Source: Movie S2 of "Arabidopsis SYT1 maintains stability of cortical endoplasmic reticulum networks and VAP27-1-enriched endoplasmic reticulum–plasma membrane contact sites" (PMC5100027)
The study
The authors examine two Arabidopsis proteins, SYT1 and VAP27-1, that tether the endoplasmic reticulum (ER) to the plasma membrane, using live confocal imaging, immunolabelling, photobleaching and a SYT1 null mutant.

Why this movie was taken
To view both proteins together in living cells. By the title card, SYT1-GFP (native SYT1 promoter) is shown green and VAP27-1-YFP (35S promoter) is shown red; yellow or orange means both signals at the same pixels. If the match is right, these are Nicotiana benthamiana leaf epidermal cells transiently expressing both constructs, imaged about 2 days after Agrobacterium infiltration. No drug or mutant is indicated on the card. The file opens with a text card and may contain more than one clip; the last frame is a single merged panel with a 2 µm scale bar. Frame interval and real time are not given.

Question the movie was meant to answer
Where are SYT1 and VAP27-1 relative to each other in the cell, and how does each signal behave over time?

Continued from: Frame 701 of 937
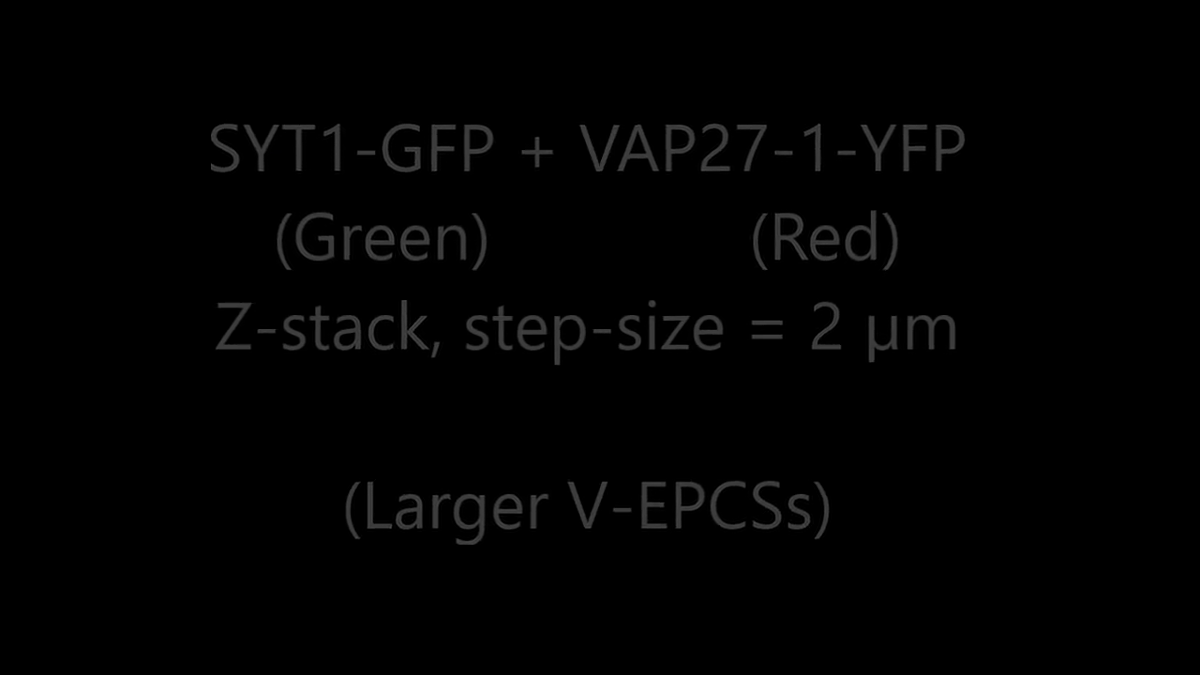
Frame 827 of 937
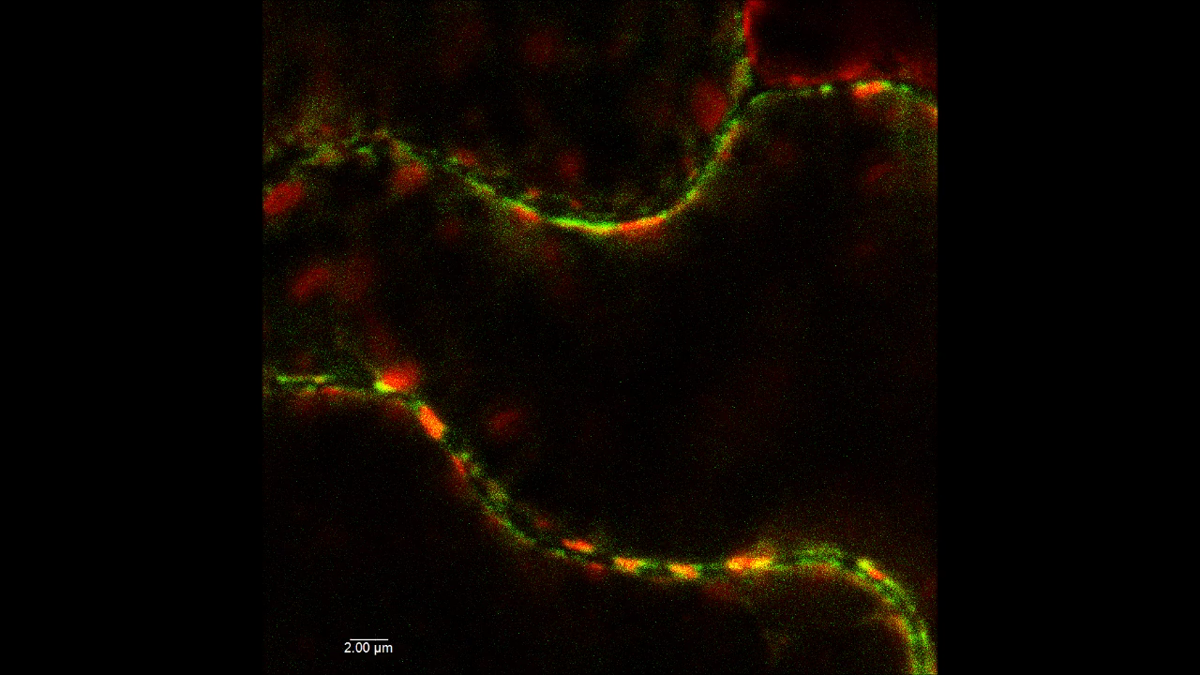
Moving inward through these planes, both tethers hug the cell surface: SYT1 and VAP27-1 lie on the outer cortical ER, then line the lobed side walls, while the probable vacuole space between stays nearly empty. The surface plane carries an SYT1 mesh with VAP27-1 patches about 1-1.5 µm across, and SYT1 is slightly weaker inside them than on the surrounding network, as neighbouring domains would be. Edge-on, many patches are 1.5-2.5 µm long but only about 0.7 µm thick, which fits flat contact areas better than deep membrane stacks. Faint interior patches resembling those above are probably out-of-focus blur. Not all patches are simple plaques: some have dim centres, and a ring-like one near the wall is still present a plane deeper, perhaps ER wrapped around a small organelle, since VAP27-1 also serves ER–mitochondria contacts (PMC9513094).

Along the lower wall, two lines separated by a dark gap are probably the cortices of neighbouring cells. The two proteins do not simply alternate there: SYT1 is often strong where VAP27-1 is, and their signals tend to rise and fall together. On the upper wall one long VAP27-1 stretch does adjoin a SYT1-rich one. The coincidence could be true sharing or overlap in depth at a steep wall.

One adjoining cell carries VAP27-1 with almost no SYT1, so strong YFP spillover cannot explain it.

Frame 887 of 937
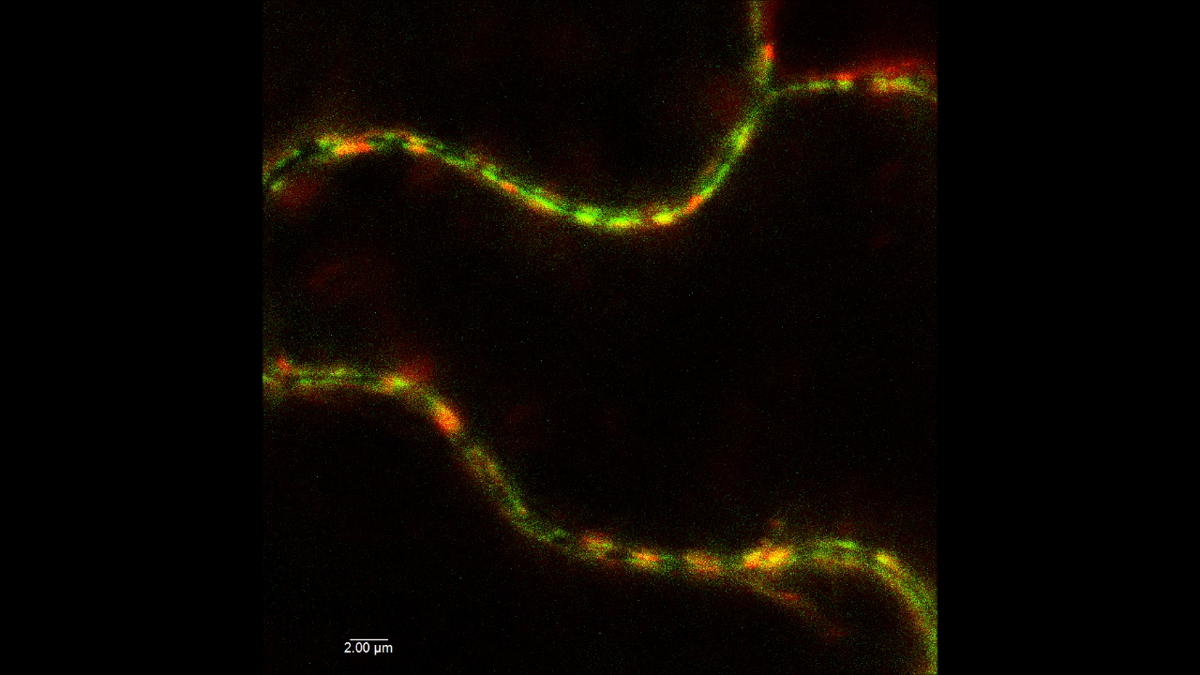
Two micrometres or so deeper, the tethers are confined almost wholly to the side-wall cortex. VAP27-1 patches in the cell interior have faded to faint haze, supporting the reading that they were blur from surface sites. The large ring-like patch bulging from the lower wall also nearly disappears. Since it was present in the two planes above, it reached perhaps 2–4 µm into the cell, blur included, so it was no thin plaque but did not extend far down.

Most VAP27-1 patches along the lower wall recur in the same order, displaced by about 0.8 µm, and SYT1 and the three-cell junction shift in the same direction, so wall tilt or drift explains this better than patch movement. These sites probably extend down the wall, though axial blur could contribute. With that displacement, patches on the upper wall cannot be matched well enough between planes to say that one protein replaces the other with depth. Mixed signal is commoner: most of the VAP27-1-rich wall now carries strong SYT1 as well, either because the two share these sites or because closely apposed cortices blur together.

A VAP27-1-rich strand with weaker SYT1 leaves the lower wall beside a mixed patch and runs about 6 µm into the cell on its far side, probably free VAP27-1 in ER of a cytoplasmic strand.

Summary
SYT1 and VAP27-1 sit in one continuous cortical ER, where fixed points hold the network to the plasma membrane while the membrane between them is remodelled. In the first clip (0–60 s), a thick ER strand extends, broadens and then tightens into a cable, probably pulled by actin and myosin; at 30 s a mass rich in both proteins passes on it. SYT1 lines tubules and fills the strand. Most VAP27-1 patches stay put, but some stretch, split, travel and draw together again. In the second clip (0–165 s), SYT1 forms discrete spots that hold position while tubules and meshes change between them. Compact VAP27-1 clusters are equally still, whereas its elongated patches reshape, sometimes reversibly. Focus drifts slowly from 0 to 77 s, jumps by 88 s and returns by 154–165 s across curved cortex, so large losses and returns of SYT1 are optical; the same sites come back in the same places. In the Z-stack (no times), both proteins follow the surface and side walls. VAP27-1 patches are up to 2.5 µm long, mostly thin as flat contacts would be, though one ring-like patch spans two planes.

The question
Partly answered. SYT1 and VAP27-1 are enriched in different, often adjoining domains where resolution is best: the brightest VAP27-1 clusters have little SYT1 in the second clip and in the surface plane (frames 91, 459, 541, 725). Separation is incomplete. Many weaker VAP27-1 maxima coincide with SYT1 spots, only part of which GFP spillover can explain, and along the lower side wall the two rise together (827, 887), where depth overlap cannot be excluded. In the second clip over 90% of bright SYT1 spots are still within 0.3 µm of their starting place at 165 s, and so are the bright VAP27-1 clusters (377–613). SYT1 spots are steadier than mobile or reshaping VAP27-1 (197–271, 537), but not than compact VAP27-1 clusters. The clips differ in region and sampling, and 35S may enlarge VAP27-1 sites. Molecular exchange cannot be seen here; in the study's photobleaching movie, one wild-type VAP27-1 spot regained most of its signal within 60 s without moving, so a still site can have exchanging members.

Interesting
1. A VAP27-1 fragment leaves one patch at about 40 s and moves roughly 2.4 µm in 5 s, while the central pieces separate and nearly rejoin. VAP27-1 sites may divide and be carried by the cytoskeleton. I am fairly sure of the motion, unsure that the fragment was a tether. Test: fast imaging with an actin marker, latrunculin B and native-promoter VAP27-1.

2. SYT1 lines tubules in the first clip but forms spots in the second. Another movie of the study, with a luminal ER marker, also shows SYT1 in long tubule stretches, labelled by its card "extended S-EPCSs", so lined tubules may be long contacts and not free protein. Expression level or focal depth could also explain the difference. Confidence is low. Test: follow one cell through quiet and remodelling phases, quantifying SYT1 level and distance to the plasma membrane.

3. Along the lower side wall, several VAP27-1 patches seem to span both apposed cortices (827, 887). Sites in neighbouring cells might align, perhaps at plasmodesmata. Confidence is low, because blur could merge them. Test: callose staining, super-resolution imaging, and different VAP27-1 fluorophores in adjacent cells.

